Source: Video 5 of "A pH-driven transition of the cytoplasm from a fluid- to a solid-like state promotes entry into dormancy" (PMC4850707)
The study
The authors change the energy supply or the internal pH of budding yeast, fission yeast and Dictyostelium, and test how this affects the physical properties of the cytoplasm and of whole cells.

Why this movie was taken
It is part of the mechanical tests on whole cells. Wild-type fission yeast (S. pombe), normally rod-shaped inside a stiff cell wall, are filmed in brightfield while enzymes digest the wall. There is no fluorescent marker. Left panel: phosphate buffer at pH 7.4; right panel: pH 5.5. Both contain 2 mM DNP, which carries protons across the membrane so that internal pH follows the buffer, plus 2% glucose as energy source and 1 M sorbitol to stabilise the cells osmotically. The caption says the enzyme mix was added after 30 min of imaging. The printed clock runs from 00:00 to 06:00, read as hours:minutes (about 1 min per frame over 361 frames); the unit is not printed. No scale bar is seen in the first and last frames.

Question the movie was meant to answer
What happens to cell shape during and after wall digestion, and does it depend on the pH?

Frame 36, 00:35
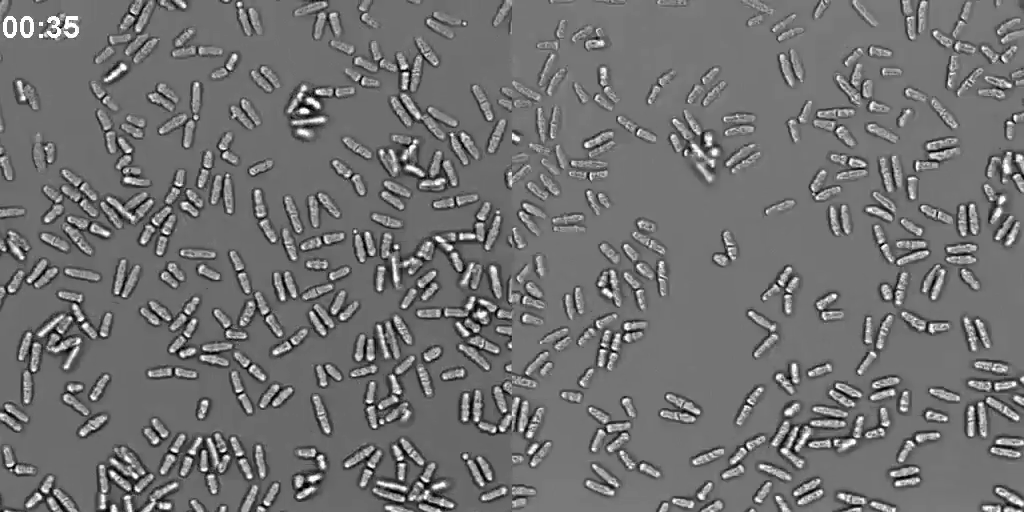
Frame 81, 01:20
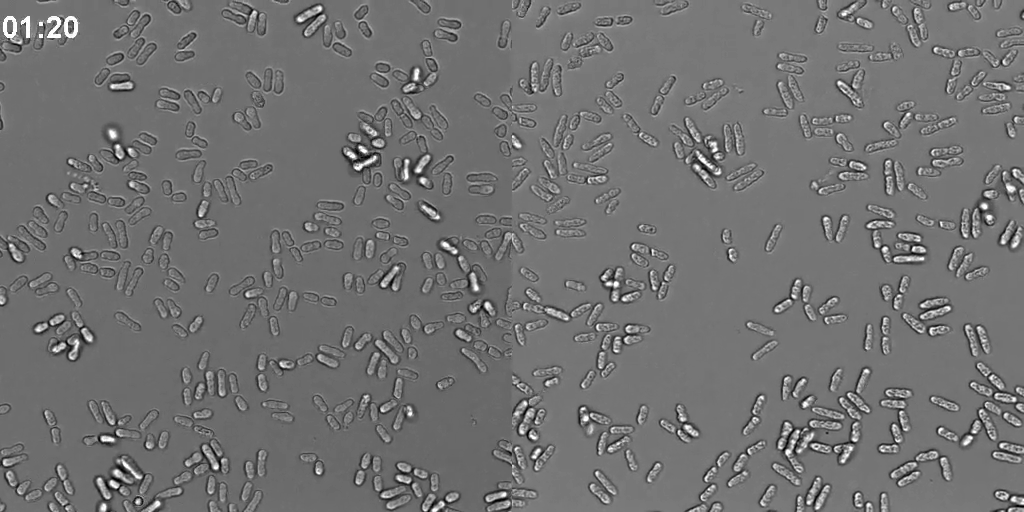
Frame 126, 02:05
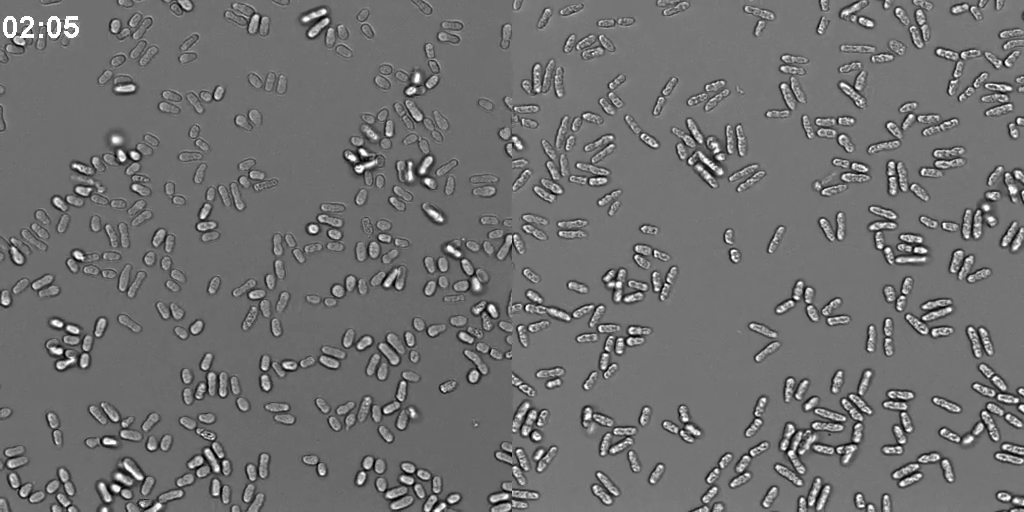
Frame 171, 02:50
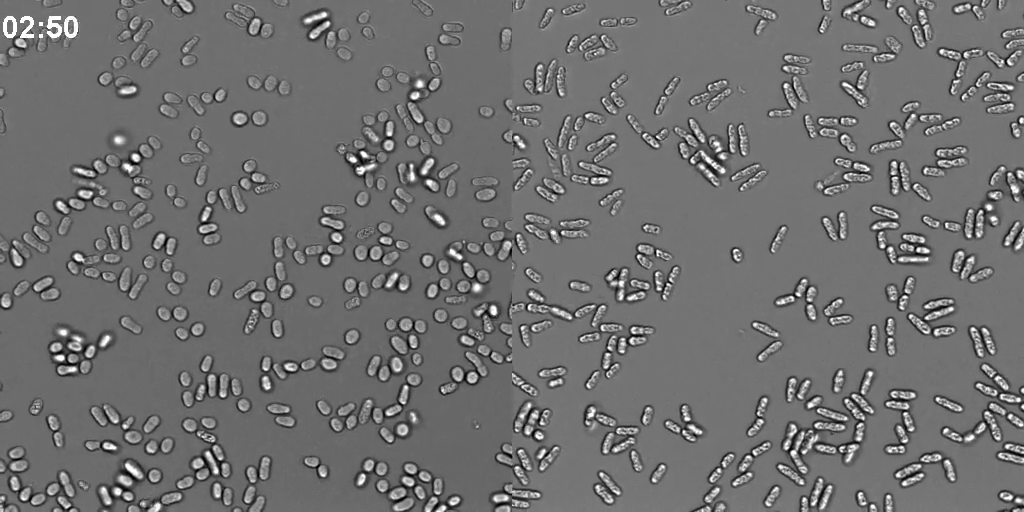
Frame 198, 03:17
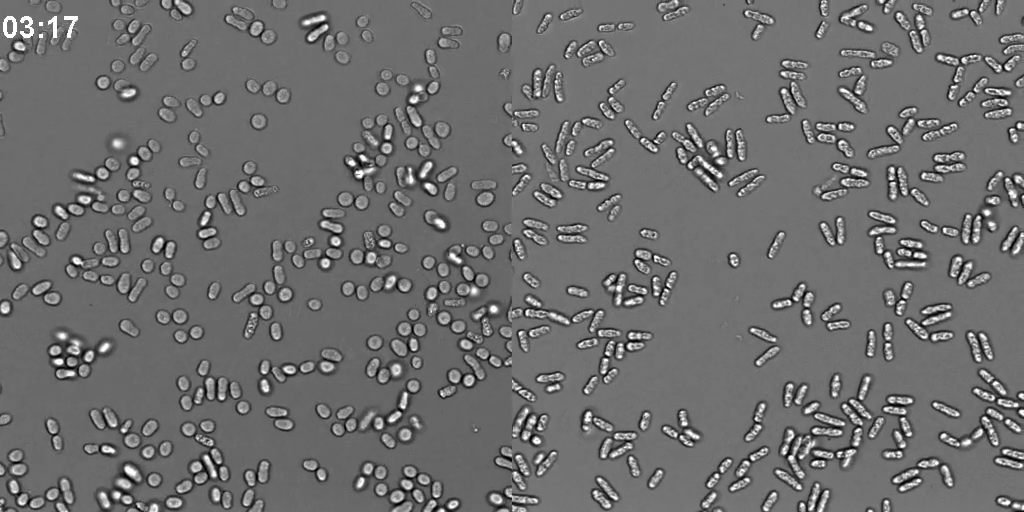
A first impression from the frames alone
Acidified cells change shape briefly after enzyme, then stay frozen for about five hours. The notes stress that acidified cells stay rods, but they do change early. Between about 00:35 and 01:00 blunt ends taper, outlines become uneven and many joined daughters part. From about 01:20 to 06:00 the same cells keep nearly the same lengths, kinks and constrictions. My inference is that the wall loosened early and a material with a yield stress relaxed only its small features, such as corners and ends, because surface tension is too weak to reshape the whole rod. Alternatives are normal rounding of new ends after septum cleavage under residual turgor, or a partly digested wall that stopped yielding. A refocus at about 00:35 exaggerates the difference in outline. If real, the size of the smallest surviving feature would give a bound on cytoplasmic strength without a probe.

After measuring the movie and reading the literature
Acid-treated yeast stay rods; early change is small
When enzymes dissolve their wall, a few acid-treated fission yeast visibly lose flared ends and split from sister cells, but measured over 115 cells the early change is small and does not alter their proportions, so it gives no measure of how strong the cell interior is.

Fission yeast are rods because a stiff wall holds them. The first reader proposed that acidified cells relax briefly after enzyme and then freeze, revealing a yield stress.

The tests that would decide this come out against it or cannot be run. Over 115 tracked acid cells, length/width is unchanged in the supposed burst (2.37 at frame 37, 2.35 at frame 81) and declines more later (2.18 at frame 361, 105 cells). Length does fall about 7% early, but width falls too, as focus drift or isotropic shrinkage would give. Cells with a flared end went from about 46 to 40 of 115, after a peak of about 58, and from about 50 to 52 of 112 at neutral pH, so there is no clear population-wide smoothing in either panel. Outline roughness falls late, not early, and width profiles are too noisy (correlation 0.18) to ask which features survive. No wall stain or sharp pre-enzyme acid image exists: the acid panel is defocused until frame 35.

Part of the observation is visible by eye. Two tracked hammer-ended acid cells change their flat ends around frames 43-50, and at least two joined pairs part. Similar changes appear in the neutral crops examined, whose cells later round; the same measurement detects this (length/width 2.38 to 1.53). Flared and wavy outlines are present before enzyme at neutral pH, and acid hammer ends are visible from frame 1. The long persistence of the rod is sound for the median cell, though values scatter and some cells fade to ghosts.

My preferred account is digestion of wall and septum around an already dented body, exaggerated by focus. That cause is inferred. Support comes from elsewhere: in Video 6 energy-depleted bodies leave visible sheaths and keep knobs, and the paper reports equal enzyme activity across pH and loss of wall stain. I saw no sheath leaving an acid cell, and the end counts do not positively support my account.

The lasting rod is the paper's own result in text, Fig. 5C-D and Videos 4-5. The nearest other paper opened, PMC6857596, shows starved fission yeast slipping from their walls as solid cylinders with shrivelled surfaces. What is left as new is a small early end change in a few cells, of uncertain cause and little use as a strength gauge.

One lead remains uncounted: about ten end blebs in one neutral crop at frame 39, none noticed in three acid crops.

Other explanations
1. Yield-stress relaxation of small features only (the reader's reading): about 6%. For: paired length falls about 7% early and about 5% in the next 280 min. Against: length/width is flat early (2.37 to 2.35) and falls later (2.18); no clear population loss of flare; roughness falls late rather than early; 2 cells keep narrow constrictions by eye; effects are about 1 px.
2. Focus and outline artefact as the main cause of the measured early change: about 15%. For: refocus at frame 36 and contrast drift to frame 46, length and width shrinking together, no count-level flare loss. Against: parting pairs and the 2 hammer ends change within focused frames.
3. Normal new-end rounding after septum cleavage: about 6%. For: hammer ends sit at division sites. Against: by eye they stay flared for over 20 min before enzyme at pH 7.4 (frames 9-31).
4. Partly digested wall holding the late rod: about 8%. For: no stain in this movie; pH 7.4 cells also remain elongated for over an hour before rounding. Against: the paper's stain, lysis and re-rounding data, the last from one cell at pH 6.0.

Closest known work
Nearest: PMC6857596, Reversible solidification of fission yeast cytoplasm after prolonged nutrient starvation, 2019 (opened). Same: rod kept after wall loss, cells slipping from wall shells as solid cylinders, shrivelled and indented surfaces in hypertonic medium, persistence for days. Different: starvation, not DNP at pH 5.5, and a different proposed mechanism. PMC4850707 (source, opened): lasting rods at low pH; differs only in not describing early end changes. Left as new: a small early end change in a few cells, which the population count does not support. PMC3240611 (opened): ordinary spheroplasts are round. PMC3892166 (abstract only): turgor-driven protrusions in a wall mutant. PMC4811765 (abstract only): restricted mobility on glucose starvation. Searches on elastocapillary smoothing and new-end rounding gave no matching title or abstract.

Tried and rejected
Frame-wise segmentation returned no output once, then merged neighbours; linked segmentation kept too few cells (25 and 17 tracks; 3 and 5 near the end), and its acid length-minus-width fell later, to 0.81-0.88 of frames 68-90 by frames 201-300 (5 cells), which also speaks against an early-only change. Hand seeds: 7 of 8 acid tracks reached the end, but at least one (R6) switched cell; 3 of 4 neutral seeds were off-centre and 1 was lost. Final automatic tracks are uncurated and include crowded or joined cells. Blebs, ghosts and pair separations were not counted over the field.

